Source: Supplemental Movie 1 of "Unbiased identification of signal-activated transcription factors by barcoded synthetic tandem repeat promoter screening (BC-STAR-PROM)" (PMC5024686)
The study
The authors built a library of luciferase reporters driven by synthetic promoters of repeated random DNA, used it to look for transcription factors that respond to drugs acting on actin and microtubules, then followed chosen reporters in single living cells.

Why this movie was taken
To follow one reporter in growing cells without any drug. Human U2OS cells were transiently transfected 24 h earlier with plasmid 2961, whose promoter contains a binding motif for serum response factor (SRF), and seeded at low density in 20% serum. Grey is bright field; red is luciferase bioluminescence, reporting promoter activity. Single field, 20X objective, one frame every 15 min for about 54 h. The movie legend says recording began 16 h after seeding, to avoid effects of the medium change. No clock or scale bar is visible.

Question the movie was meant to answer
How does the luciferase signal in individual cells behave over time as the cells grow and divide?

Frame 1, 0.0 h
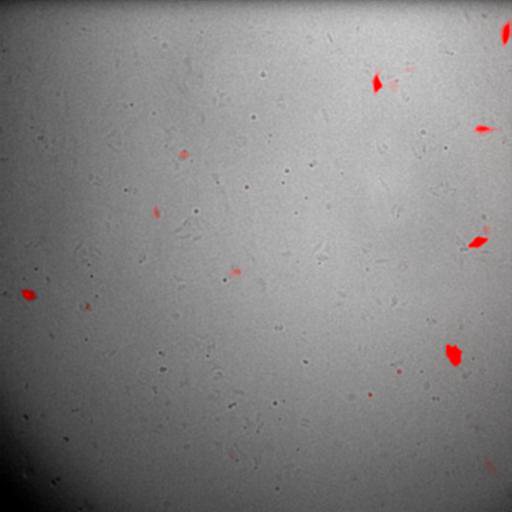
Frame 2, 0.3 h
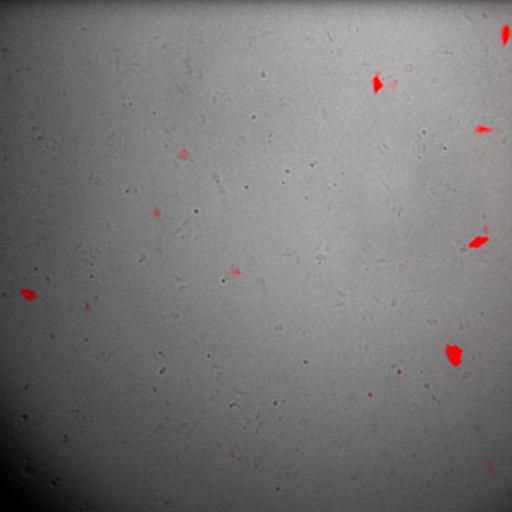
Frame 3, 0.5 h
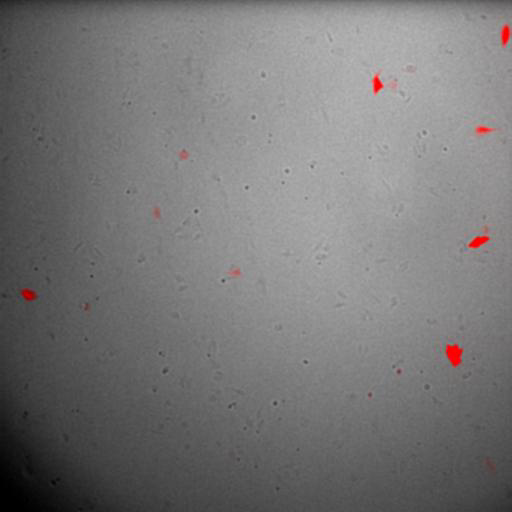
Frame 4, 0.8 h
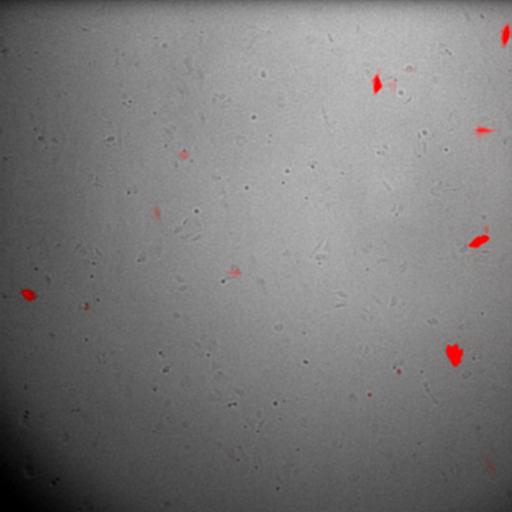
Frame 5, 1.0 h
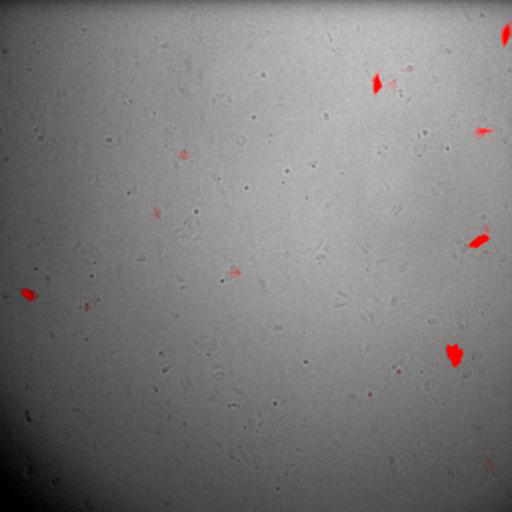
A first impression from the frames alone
A weakly emitting cell site stays traceable for about a day, then bursts to near saturation. Seen: the cell that dominates the field at 28-37 h is not a new emitter. Its site can be followed in the close-ups from the faint patch at 0.0 h. It weakens toward 10 h, looks slightly stronger at about 12-17 h, nearly vanishes at 23-25 h, then rises steeply from 26.6 h to a peak near 32 h. The earlier notes treated the faint start and the late burst separately. Inference: if this is one cell or lineage, it kept functional plasmid through a long low phase, and the promoter or its template was strongly re-engaged. Simple plasmid loss or luciferin loss cannot produce this, and nor can a single transfection pulse with one rise and one fall. Established knowledge: SRF can be re-activated by changes in actin state. Plasmid released from chromatin silencing, or re-entering the nucleus, is a non-SRF alternative. An unlit neighbour touching the cell rounded at 25.4 h and split at 26.1 h, so a daughter of that neighbour could instead be the cell that lit.

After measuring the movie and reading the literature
Dim reporter cell fades, then relights strongly
At one site in one movie, a faint glow faded out over about a day and then flared within three hours, most likely because one long-lived cell switched its reporter back on, although the movie cannot prove it is the same cell or why it relit.

What cannot be settled comes first. The movie has no lineage marker and no constitutive reporter, so neither the identity of the relit cell nor an SRF cause can be tested. Light is also broken: between 22.8 and 26.1 h only compression residue remains.

The brightness history, at one site in one movie, is real. A human cell transfected with an SRF-responsive luciferase reporter starts faint (3864 display units at 0-1 h), falls to 833 at 9-10 h, recovers to 2659 at 13-15 h, sinks to 72 at 23-25 h, and climbs to about 30000 at 31-32 h, half of it by 27.9 h. The peak is clipped. Empty boxes read zero and grey level is steady, so gain or splicing does not explain it.

Is it one cell? Probably, at 65-70%. A body with an attached dark granule persists, and the granule ends up inside the newly red body. The adjacent cell has its own precursor below, rounds at 25.4 h and is split at 26.1 h. Three bodies are then visible, and the first red lies on the upper, undivided one, so a daughter of the neighbour is unlikely. Against the one-cell reading, the late faint glow is centred about 2 px from where the neighbour later rounds and about 4 px from burst onset. Part of the faint phase may belong to that neighbour.

Why did it relight? Untested. Renewed promoter activity is the simplest inference, because 2961 needs SRF and MRTF for drug induction and the paper reports bursts between divisions. Fresh nuclear entry of plasmid fits poorly: in U2OS it follows the cell's own mitosis by 2-5 h, and none was detected here. Release of stored or silenced plasmid remains open.

The burst starts 15-30 min after the touching cell divides, and force can move MRTF within minutes. But of seven burst onsets in the movie, two have a clear adjacent division, three have none and two are unclear. The lags differ, and the chance rate of a round object nearby is 2-7% per site. I do not claim a link.

The paper's Fig. S7C follows another cell from this movie, so this one is unplotted. In the control Movie 2, neither of two flagged sites was a fade-and-relight; in Movie 3 the one hit inspected held several mobile cells. This is a single, unreplicated case of the reporter bursting that the paper already describes.

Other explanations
1. A daughter of the dividing neighbour lit: about 12%. For: onset 0.25-0.5 h after cytokinesis, within 10 px. Against: both daughters are visible and unlit while the upper body lights; newly imported plasmid is expressed in U2OS 2-5 h after segregation (RFP, including maturation lag).
2. Faint and bright phases came from two different cells: about 20%. For: centroid shift, overlapping outlines, gap in light. Against: one granule-marked body persists.
3. Cause is plasmid-level (release from silencing or storage): about 25%, untested. For: plasmid can be held in a cytoplasmic container, in some cases after leaving the nucleus. Against: import is tied to telophase and no mitosis of cell A was detected.
4. Cause is the touching cell's division, via force on MRTF-SRF: about 8-10%, untested. Count in this movie: clear adjacent division before onset in 2 of 7 burst onsets (this cell; the Fig. S7C cell, about 3.3 h before); none in 3 of 7; 2 of 7 unclear because of round debris or the image edge. Random points have a round-object detection within 16 px in the preceding 14 frames 6.9% of the time, and within 12 px in 5 frames 2.4%; the detector also counts debris and the points are not restricted to cells, so 2 of 7 chosen after the fact is not good evidence of a link.
5. Gain, splice or focus artefact: <2%.

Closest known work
Nearest: PMC5024686 (opened, the source): same reporter and movie, single-cell 2961 bursts between divisions, and a minority second peak in a stable line. Left as new: only one site with a faint, dark, then bright sequence with no detected division of the lit cell.
PMC8776997 (opened): in U2OS and HeLa, transfected plasmid is expressed only after mitosis, at 2-5 h (median 150 min); here prior expression at the site and no detected mitosis of the lit cell.
PMC10559310 (opened): plasmid enclosed in a cytoplasmic 'exclusome', sometimes after leaving the nucleus; could explain fading, but passages read show no re-expression.
PMC6438519 (opened): imposed force moves MRTF-A into the nucleus in minutes to 30 min in myoblasts; no dividing neighbour.
PMC12813672 (opened): MRTF-SRF needed for proliferation; no single-cell pulses in passages read.

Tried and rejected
- Gain change, splice or duplicate frames: rejected.
- Continuous low light through 23-26 h as proof of one cell: rejected, codec residue.
- Burst in a daughter of the dividing neighbour: disfavoured.
- Neighbour division as a general trigger: not supported, 2 of 7 onsets clear, 3 of 7 absent, 2 of 7 unclear.
- Automated dip-then-burst screen finds this site at 3176 to 0 to 28437. Movie 2: 0 of 2 hits real. Movie 3: the 1 inspected hit is several mobile cells.
- First crop of the Fig. S7C cell cut off its upper part; redone.

